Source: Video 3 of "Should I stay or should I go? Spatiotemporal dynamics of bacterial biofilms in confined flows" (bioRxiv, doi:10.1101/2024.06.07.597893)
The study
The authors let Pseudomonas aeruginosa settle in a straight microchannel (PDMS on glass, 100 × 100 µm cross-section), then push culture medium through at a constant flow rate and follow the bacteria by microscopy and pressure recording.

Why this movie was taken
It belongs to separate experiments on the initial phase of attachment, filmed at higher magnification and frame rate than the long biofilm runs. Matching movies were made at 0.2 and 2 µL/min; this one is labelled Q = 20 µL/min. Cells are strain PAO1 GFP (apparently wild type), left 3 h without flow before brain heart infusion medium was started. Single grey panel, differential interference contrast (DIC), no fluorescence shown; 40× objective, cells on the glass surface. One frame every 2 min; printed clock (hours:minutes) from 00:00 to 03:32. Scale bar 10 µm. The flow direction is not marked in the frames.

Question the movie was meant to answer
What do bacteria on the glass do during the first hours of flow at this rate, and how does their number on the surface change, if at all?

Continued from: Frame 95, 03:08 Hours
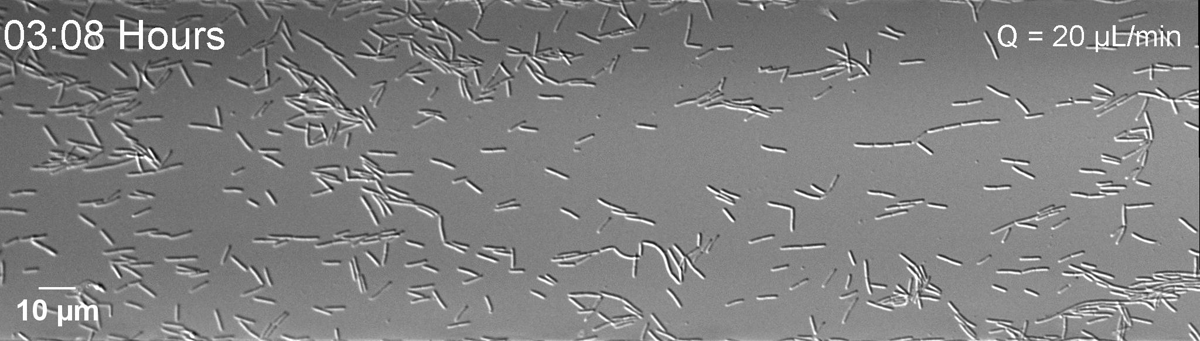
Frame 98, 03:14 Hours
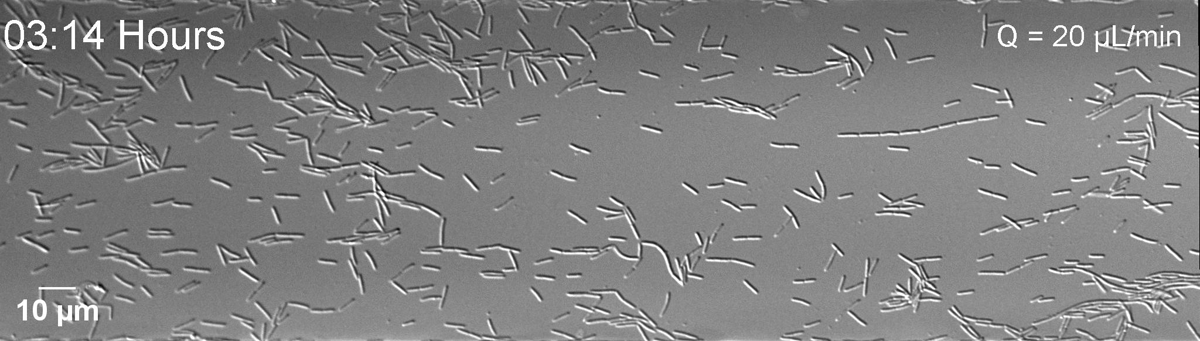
The *P. aeruginosa* clusters are re-forming broken links from different rods, so connections recur at the same sites although individual contacts don't last. The angular box beneath the neighbouring cluster opens by 03:10 into loose uprights. By 03:14, rods there lie in a string reaching the stack left of centre, partly restoring the link; twitching recruitment is the likeliest cause. The two merged lines left of the S-shaped resident separate by 03:12, so that union was temporary.

Right of centre, the kinked string straightens by 03:10 as the visiting rod folds alongside it, and by 03:14 that rod lies free a few micrometres away. The string itself lengthens from about 41 to 45 µm, roughly what its members' growth should add in 6 min. It is therefore best read as unseparated siblings with flexible joints that visitors touch but do not build.

Near the left end, a compact hub, which includes the old small fan, keeps its converging poles while rods beside it close into a second fan and join it end to end by 03:14. Other rods reach the otherwise steady S-shaped resident. Overall cover gains about 5%.

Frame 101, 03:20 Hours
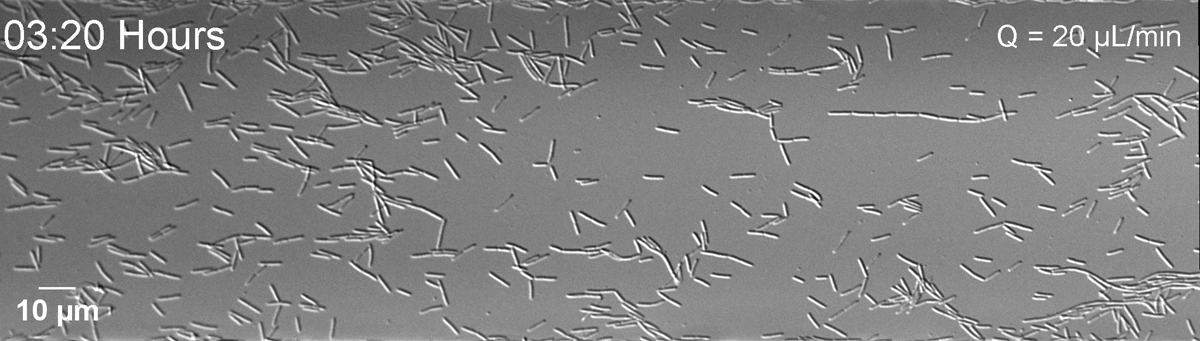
The *P. aeruginosa* population keeps rewiring, and joined strings now swing as units as well as touching neighbours. Right of centre, the long string pivots from a tilt to nearly horizontal by 03:20: its free end swings about 6 µm while the other end stays near the same site. At that steady end, an upright rod makes contact by 03:18 and crosses the line by 03:20 with another rod just beyond it, and a short rod lies alongside, so neighbours are being captured there. The string's own eight or so cells lengthen from about 45 to 49 µm, which growth alone would explain. Twitching by member cells probably drives the swing, though drag could help turn it.

The upper-central bundle gains a branched tail: a rod hangs from its tip by 03:18, then links with rods just below by 03:20. Near the left end, the new fan flattens, yet its bridge to the compact hub holds.

Elsewhere the string toward the stack left of centre loosens after 03:16, and rods visiting the S-shaped resident have mostly left by 03:20, so those contacts were brief. Overall cover gains only a few per cent.

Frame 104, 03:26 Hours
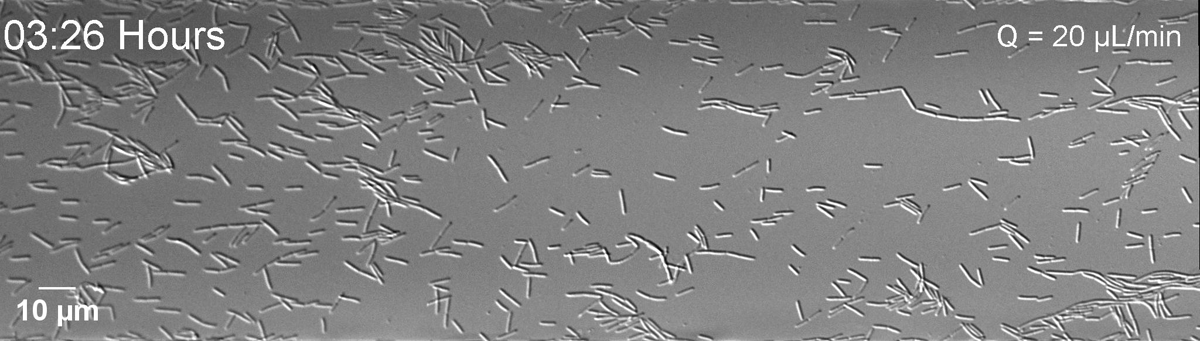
The *P. aeruginosa* population is still exchanging links, and its long string now behaves as flexibly joined cells. Right of centre, the nearly straight string develops a gentle wave at 03:22, shifts slightly along its length by 03:24, then bends sharply at two joints by 03:26. One arm has swung close to the cluster above while the other remains nearly horizontal. Member cells probably pull in different directions through pili, though drag acting on a partly anchored string could also cause buckling.

The compact left hub strengthens its open side: rods below it meet end to end at 03:22, then pack into a curved bundle by 03:26. A thin line spans its interior across upright rods from 03:24; some cells may therefore overlie others, an early step toward layering, but DIC cannot establish height.

Other links fail. The upper-central bundle's branched tail detaches by 03:22 and has dispersed by 03:26, while a string below the hub breaks into singles. Number looks similar.

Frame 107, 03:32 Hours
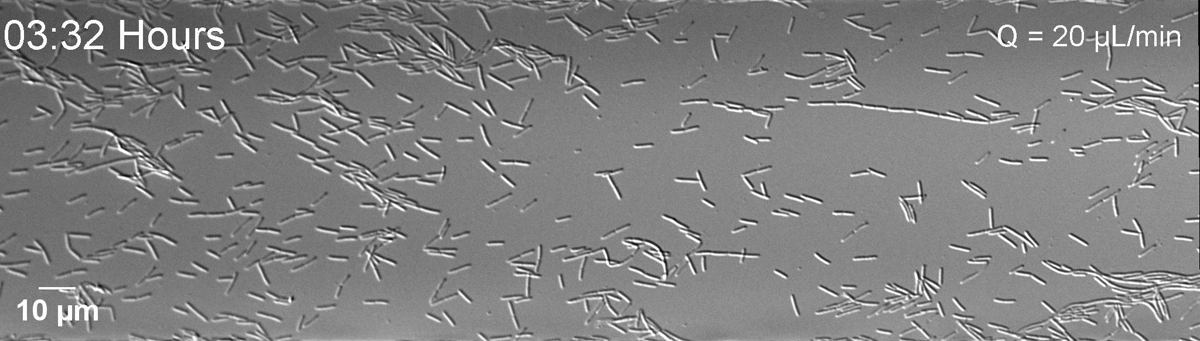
The *P. aeruginosa* population ends the movie still remodelling itself, with contacts tested and released cell by cell. The curved bundle closing the left hub's open side loosens from 03:28, so that gain was brief, while its upper side packs more densely. An end-to-end pair touches the hub's tip at 03:28 and aligns with it by 03:30. By 03:32 one rod stays in contact and the other is free, probably daughters parting as one is captured. Below, a chain appears to lose an end rod, which pivots beside the remaining three, supporting separable siblings.

Right of centre, the string's sharp bends relax by 03:28 and it lies nearly straight by 03:32, so its joints flex without breaking. Opposing pilus pulls or drag could straighten it.

Number looks similar over this interval but is now roughly four times that at the start. At this flow, growth and any arrivals have outpaced loss. Cells have built shifting, mostly flat clusters, and the once nearly bare stretch right of centre, though still thinner than the left half, has filled considerably.

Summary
*Pseudomonas aeruginosa* colonises this glass through growth, surface movement and loss acting together. At 00:00 the population was a sparse scatter of roughly 150 short rods. About two-thirds lay within 30° of the channel axis, twice the random share, and this partial alignment lasted throughout. Cells lengthened and divided, as in the daughters seen at 00:10, 02:04 and 02:56. Many then moved off independently, some in opposite directions (02:36–02:38), which fits type IV pilus-driven twitching better than drag alone.

From about 01:12, clusters captured siblings, shed members and linked end to end. Fans of rods converged on shared poles, suggesting polar adhesion, but most contacts lasted minutes. One string stayed joined: it grew from about 24 µm at 02:30 to 49 µm at 03:20, swung and bent as a unit, and lay nearly straight at 03:32.

Surface cover rose in every interval, doubling in about 80 min in the first hour and about 105 min after 02:00. By 03:32 it was nearly five times the start. The stretch right of centre, almost bare at first, filled proportionally fastest but stayed thinner than the left half. Clusters remained mostly flat and no mature biofilm formed.

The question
During the first hours at 20 µL/min, cells stay, grow, divide, reposition and form shifting clusters, while some leave. Cover rises 4.8-fold; as cells are also slightly longer, number rises about fourfold. Isolated rods elongate with a doubling time near 49 min, so if all offspring stayed the gain would be roughly twentyfold. About 40–50% of new growth is therefore probably lost from the glass, less if overlapping cells in clusters are undercounted. In other work on this species, one daughter often leaves after division, more so in lineages with low cyclic-di-GMP (PMC6615863).

The movie answers clearly that flow does not strip the surface and that number rises. It cannot separate departure from arrival at two-minute sampling. In the matching movies, one field each, cover rises about sixfold at 2 µL/min but only about twofold at 0.2 µL/min, where cells also elongate more slowly (doubling near 76 min). Faster flow therefore does not mean fewer residents here; better nutrient supply may explain this, but replicates are needed.

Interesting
1. Individual rods grew longer, from about 4 µm at 00:00 to about 5 µm by 02:00. The same happened at 2 µL/min but hardly at 0.2 µL/min, which fits fresh medium speeding growth. I am fairly sure of the lengthening, less so of the cause. Segment cells over time, with a membrane dye, in rich and poor medium at one flow rate.

2. Strings grow from within. The long string's doubling time, about 49 min, matches that of single rods, so it is best read as unseparated siblings rather than cells gathered end to end. The bent resident at lower centre lengthened from about 9 to 17 µm between 02:12 and 03:14 as it buckled. Confidence is fairly high for growth, moderate for the cause of bending. In other work, chains formed in *pslG* mutants whose daughters stay joined by Psl, but not in strains with intact *pslG* (PMC9075953). Why they appear here is open. Use membrane, DNA and Psl stains, and flow pauses.

3. The uneven cover mostly follows the uneven starting scatter. Channel edges gained no consistent advantage, and crowded glass gained less in proportion than open glass. Dispersal from crowded sites, greater loss there or arrival could explain the evening-out. Confidence is moderate, since it is one field and crowded cells are undercounted. Compare several channels, and test *pilA* and *psl* mutants with faster imaging.

